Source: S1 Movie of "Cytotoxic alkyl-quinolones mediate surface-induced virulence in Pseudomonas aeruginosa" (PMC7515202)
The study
The authors mix the bacterium P. aeruginosa with host cells, chiefly the amoeba Dictyostelium discoideum, and ask whether and how the bacteria's earlier growth state (free in liquid or attached to a surface) affects what happens to the hosts, and which bacterial factors are involved.

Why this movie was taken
It is the planktonic condition of a pair; the companion movie uses surface-attached bacteria. Bacteria taken from liquid culture (strain PA14 in the paper's virulence assays) were washed, concentrated, put on a fresh glass-bottom dish and mixed with D. discoideum (AX3) at about 50 bacteria per amoeba, under a 1.5% agar pad at 25°C. Single panel, phase contrast only, with no fluorescent marker; the large cells are amoebae and the small dark rods are bacteria. Images every 5 min for 200 min (40 frames in the file). No clock or scale bar is visible in the frames seen.

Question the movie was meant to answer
When amoebae are mixed with planktonic P. aeruginosa, what happens to the amoebae and to the bacteria over about three hours?

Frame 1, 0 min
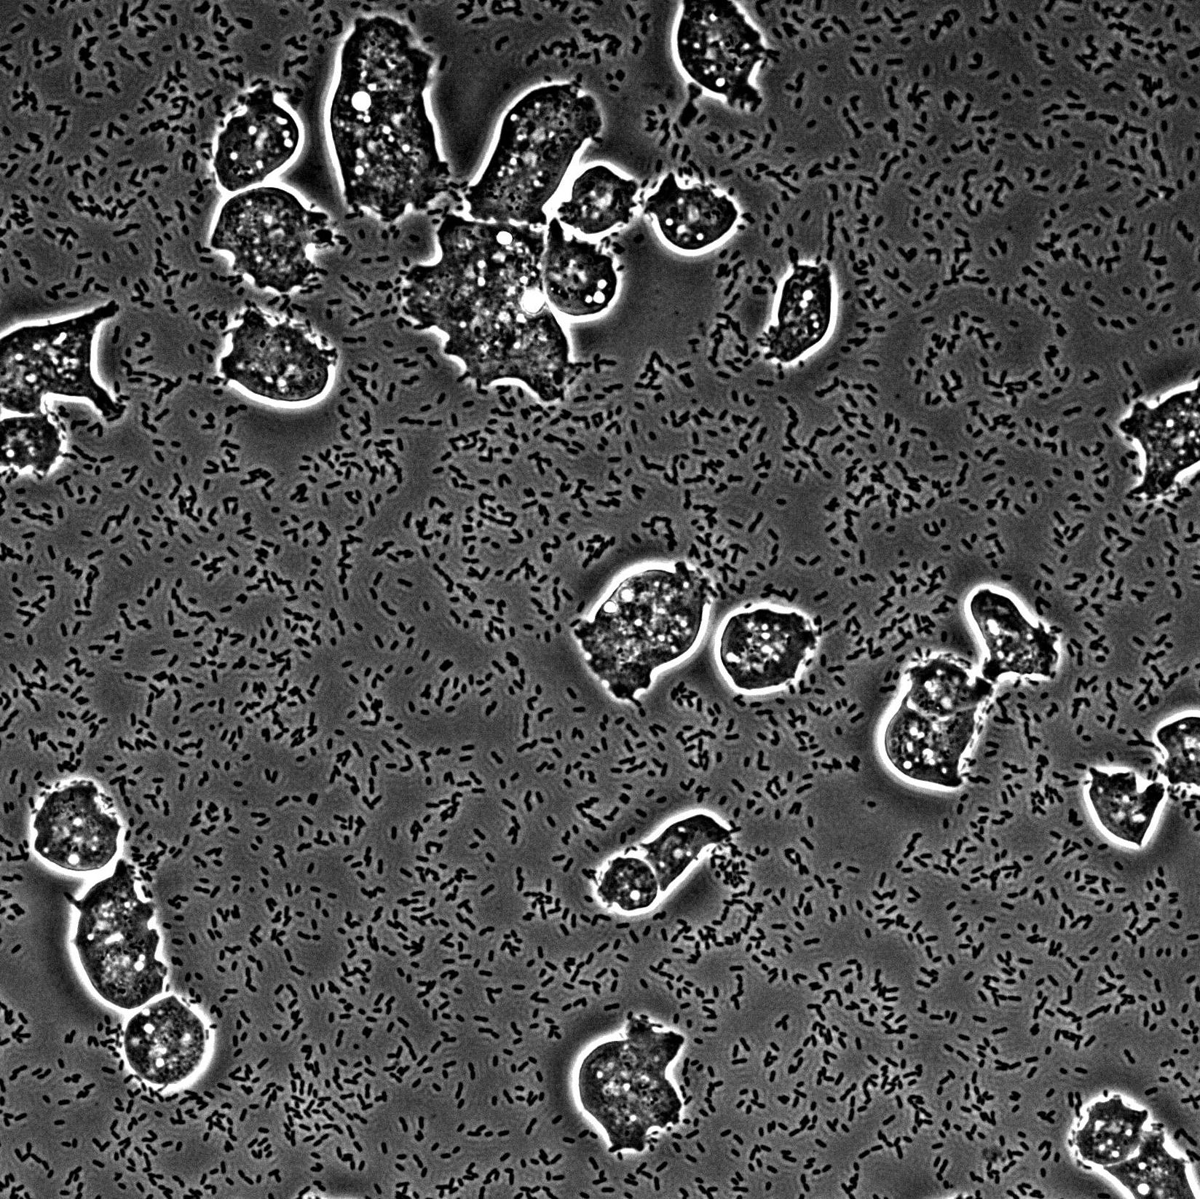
Dictyostelium amoebae are professional phagocytes that live by eating bacteria. They crawl by actin-driven protrusion, wrap prey in actin-rich cups, and digest it in acidifying phagosomes. P. aeruginosa can be food, but other work shows that it can also kill hosts with secreted toxins and quorum-sensing-controlled products, and that its virulence depends on its growth history. This experiment asks which side prevails when the bacteria come from liquid: healthy amoebae should keep moving and thin out the rods, whereas poisoned ones should round up, stop moving and perhaps lyse while the bacteria multiply.

At the start the amoebae look alive and active. Many are elongated or angular, with one smooth edge and another drawn into ragged projections, as expected of polarised, crawling cells, and their cytoplasm is granular and full of vesicles. A few are rounder, but none has clearly lysed. Rods crowd the ragged margins, where some are probably being captured, though one frame cannot separate uptake from contact. The bacteria form a dispersed single layer of mostly single or paired cells, without large microcolonies. Bare patches beside some amoebae, notably the large cluster, could be early grazing, or rods displaced as the cells prop up the agar.

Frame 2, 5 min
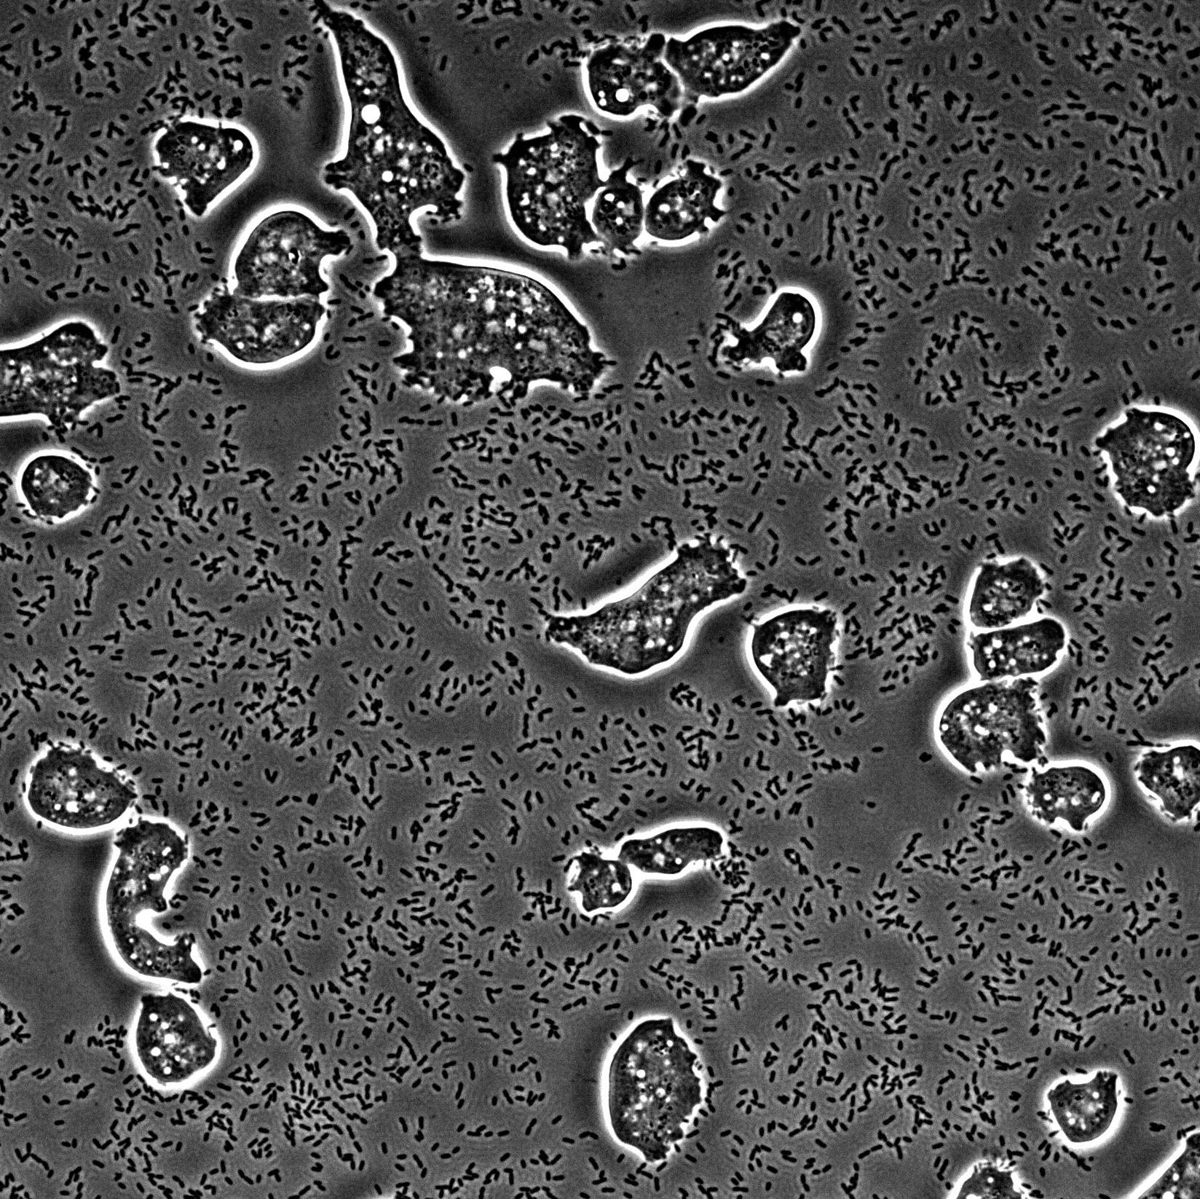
The amoebae are crawling and very probably feeding. Within five minutes nearly all have changed shape or position, so their actin machinery is working and nothing yet suggests poisoning. The big cluster has loosened: several small cells have pulled away from the largest amoeba, which has spread its ragged margin into the lawn while its smooth rear faces bare ground. Ragged fronts meeting rods and smooth backs facing cleared surface fit cells that extend protrusions and phagocytic cups toward prey while contracting behind. One amoeba in the chain of three has bent into a crescent with a deep pocket, and another has stretched out with ragged margins at both ends.

Rods away from the amoebae keep almost the same arrangement, so the agar seems to pin them and swimming is negligible. The ground amoebae vacate is left nearly empty without rods piling up at its edges, which favours grazing over displacement. Dark specks inside the largest cell's margin may be newly swallowed rods, though rods lying under or over it could look alike.

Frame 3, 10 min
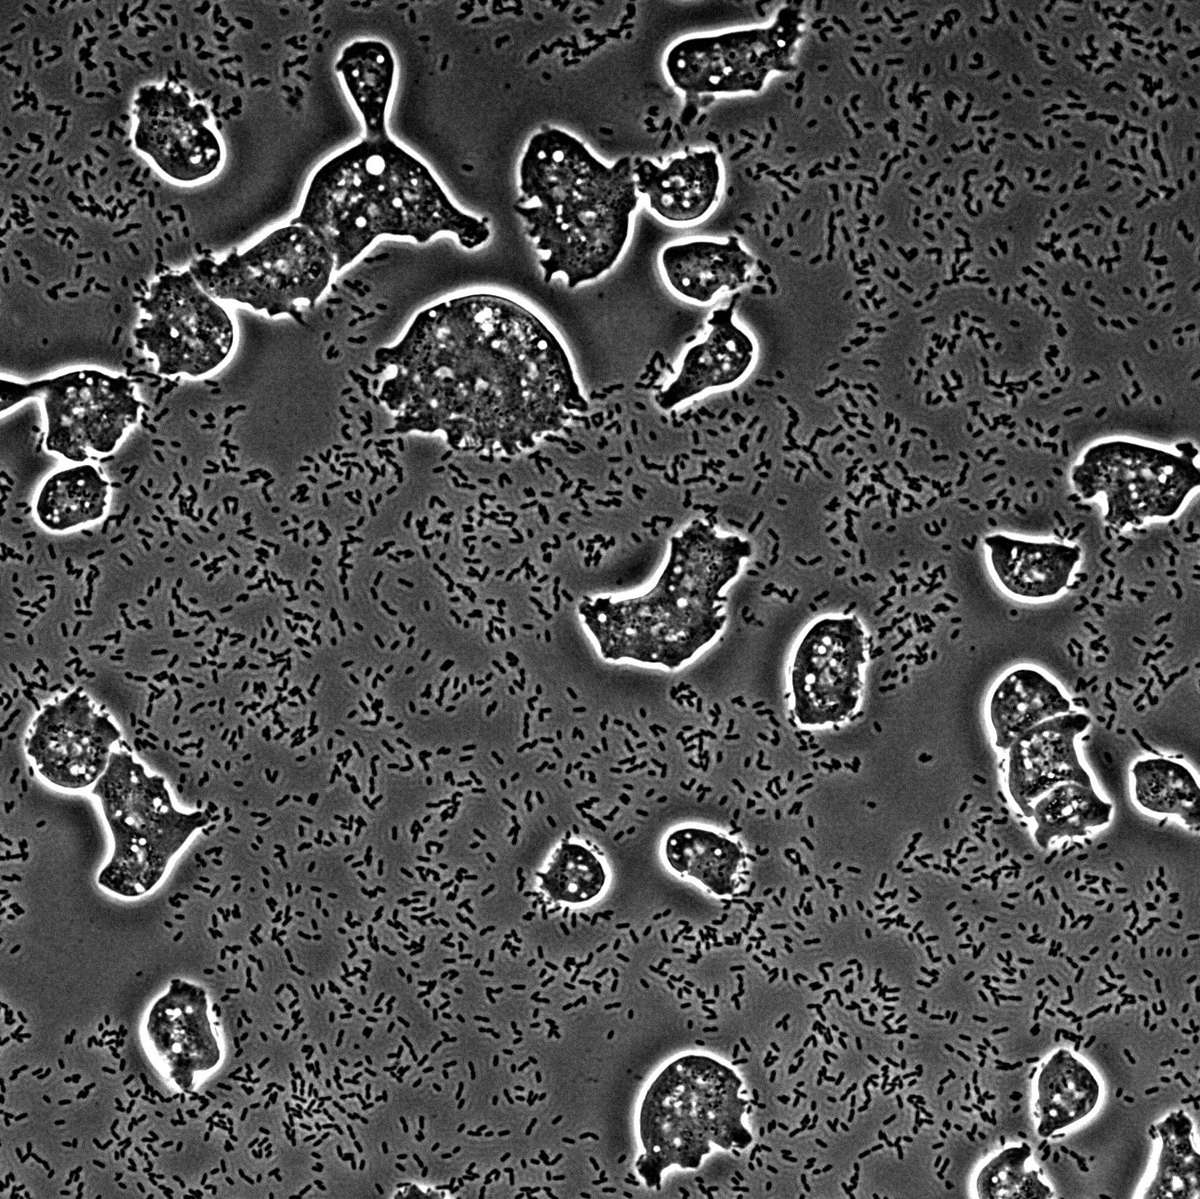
The amoebae keep crawling and feeding, and none has rounded up or lysed. The largest amoeba has pushed its ragged margin further into the lawn, detached from its elongated neighbour and rounded its smooth rear behind it. Rods just ahead of it hold their pattern rather than bunching up, and the ground behind is nearly empty, so the amoeba is more likely taking rods in than bulldozing them. Rods hidden beneath its body can't be excluded in phase contrast.

The elongated neighbour has spread into a broad body joined by a thin neck to a rounded bulb. This could be a stretched rear that will retract, or the start of fission: large, multinucleate Dictyostelium can divide by pulling apart. Elsewhere, the small pair has separated and the crescent-shaped amoeba has lost its pocket, which suggests transient contacts and rapidly remodelled actin. Five minutes is too short to judge bacterial growth.

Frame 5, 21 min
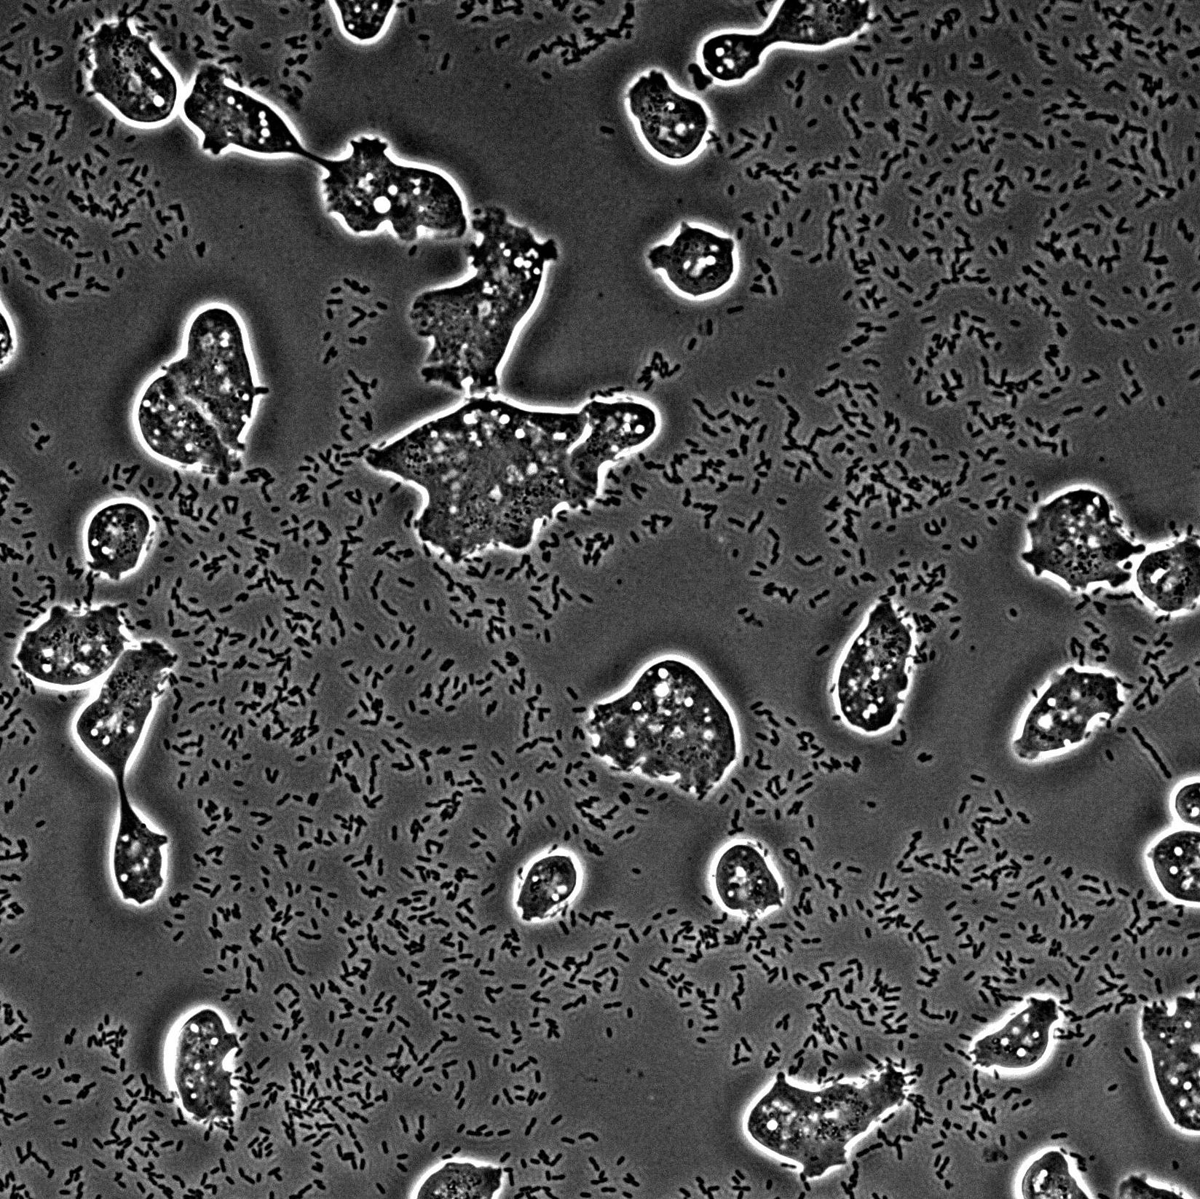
The amoebae are now visibly winning ground: they clear whatever they crawl over and still move vigorously. The central crescent-shaped amoeba and the largest one have each advanced about a body length, and the footprints they left are almost bare. Rods merely hidden beneath them should have reappeared there, so uptake is now much the better explanation. A narrow strip of rods survives between two grazed tracks near the largest amoeba, barely rearranged, so clearing follows the amoebae's paths and the bacteria are not swimming back in.

Some amoebae also appear to be splitting. The bulb seen at 10 min did not retract: it pulled away, trailing a thin thread, and the parent body has since stretched into two parts joined by another thread. A cell at the far left has likewise drawn into two lobes. Opposed crawling probably tears these cells apart, although ordinary cytokinesis can't be excluded without seeing nuclei. No lysis is visible.

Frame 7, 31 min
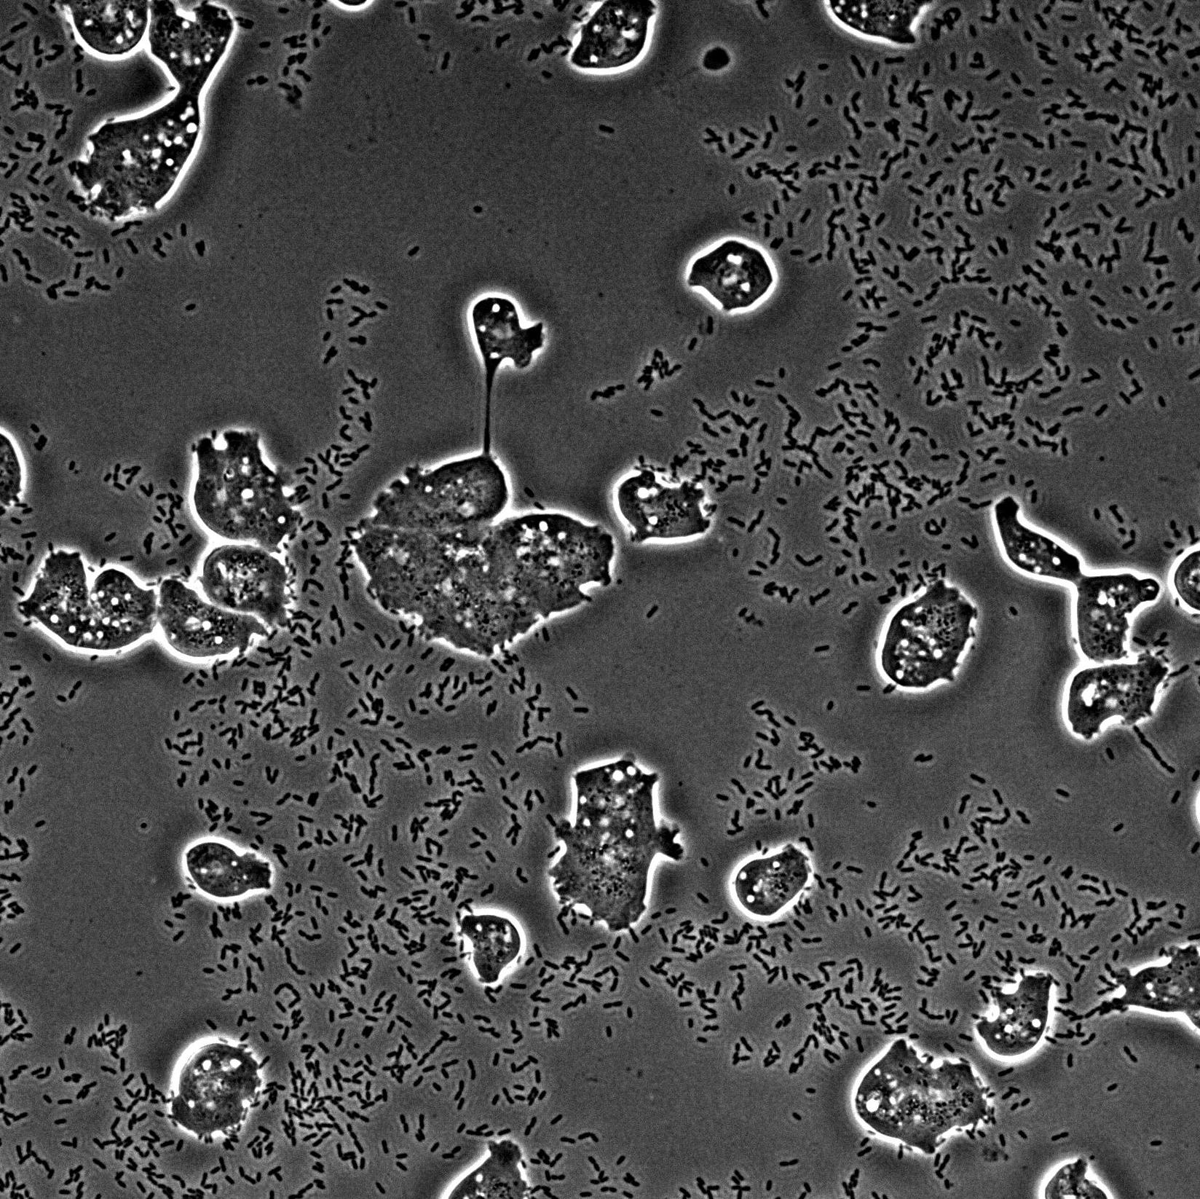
The amoebae keep grazing, and their tracks are merging into broad cleared areas. The largest and the central amoeba have both pushed further into the lawn over nearly bare footprints, while the ungrazed strip of rods beside the largest one barely changes. No visible bacterial regrowth offsets the losses. Deep notches along the largest amoeba's leading margin at 26 min are probably open phagocytic cups, and the dark specks inside it are probably captured rods.

Cell tearing has had mixed outcomes. The far-left lobe lost its thread by 26 min and now crawls independently, so that split succeeded. The two thread-linked parts of the upper-left body instead seem to have rejoined by 26 min, then necked again, so a thread does not commit a cell to dividing. Behind the largest amoeba, a neighbour pressed against its rear has drawn out a bulb on a new thread. None of the amoebae shows rounding with arrest, or lysis.

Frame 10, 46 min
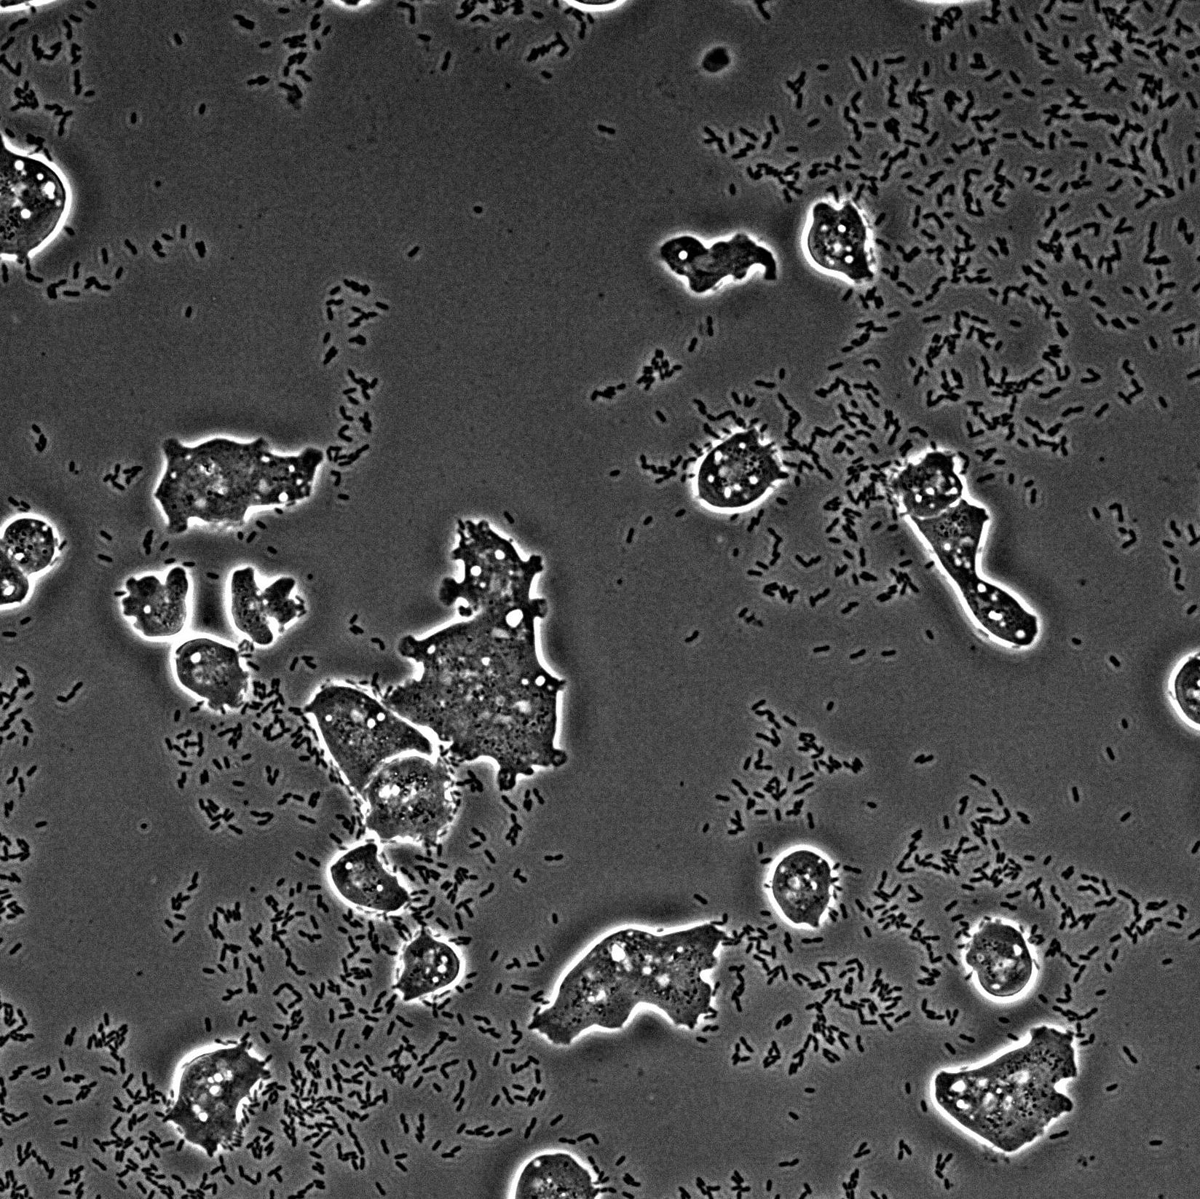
The amoebae keep eating the lawn, and one has very probably just divided. In the group left of the largest amoeba, a smooth oval cell at 41 min gives way by 46 min to two small, mirror-image cells with smooth inner faces and ruffled outer poles. That fits cytokinesis, in which daughters crawl apart on actin-rich poles, better than tearing, although nuclei aren't visible. Tearing has also gone to completion elsewhere: the bulb's thread had broken by 36 min and the fragment crawls on alone, and the upper-left thread was gone by 41 min.

The central amoeba has turned sideways along the lawn, leaving bare ground, while several smaller cells have moved into the rods below the largest one. The largest has instead sent a ragged lobe back over cleared ground, so its polarity is not fixed. Clearing is uneven: the lower-left amoeba has barely moved among dense rods, but its changing outline shows it is active. I see no lysis or obvious bacterial expansion.

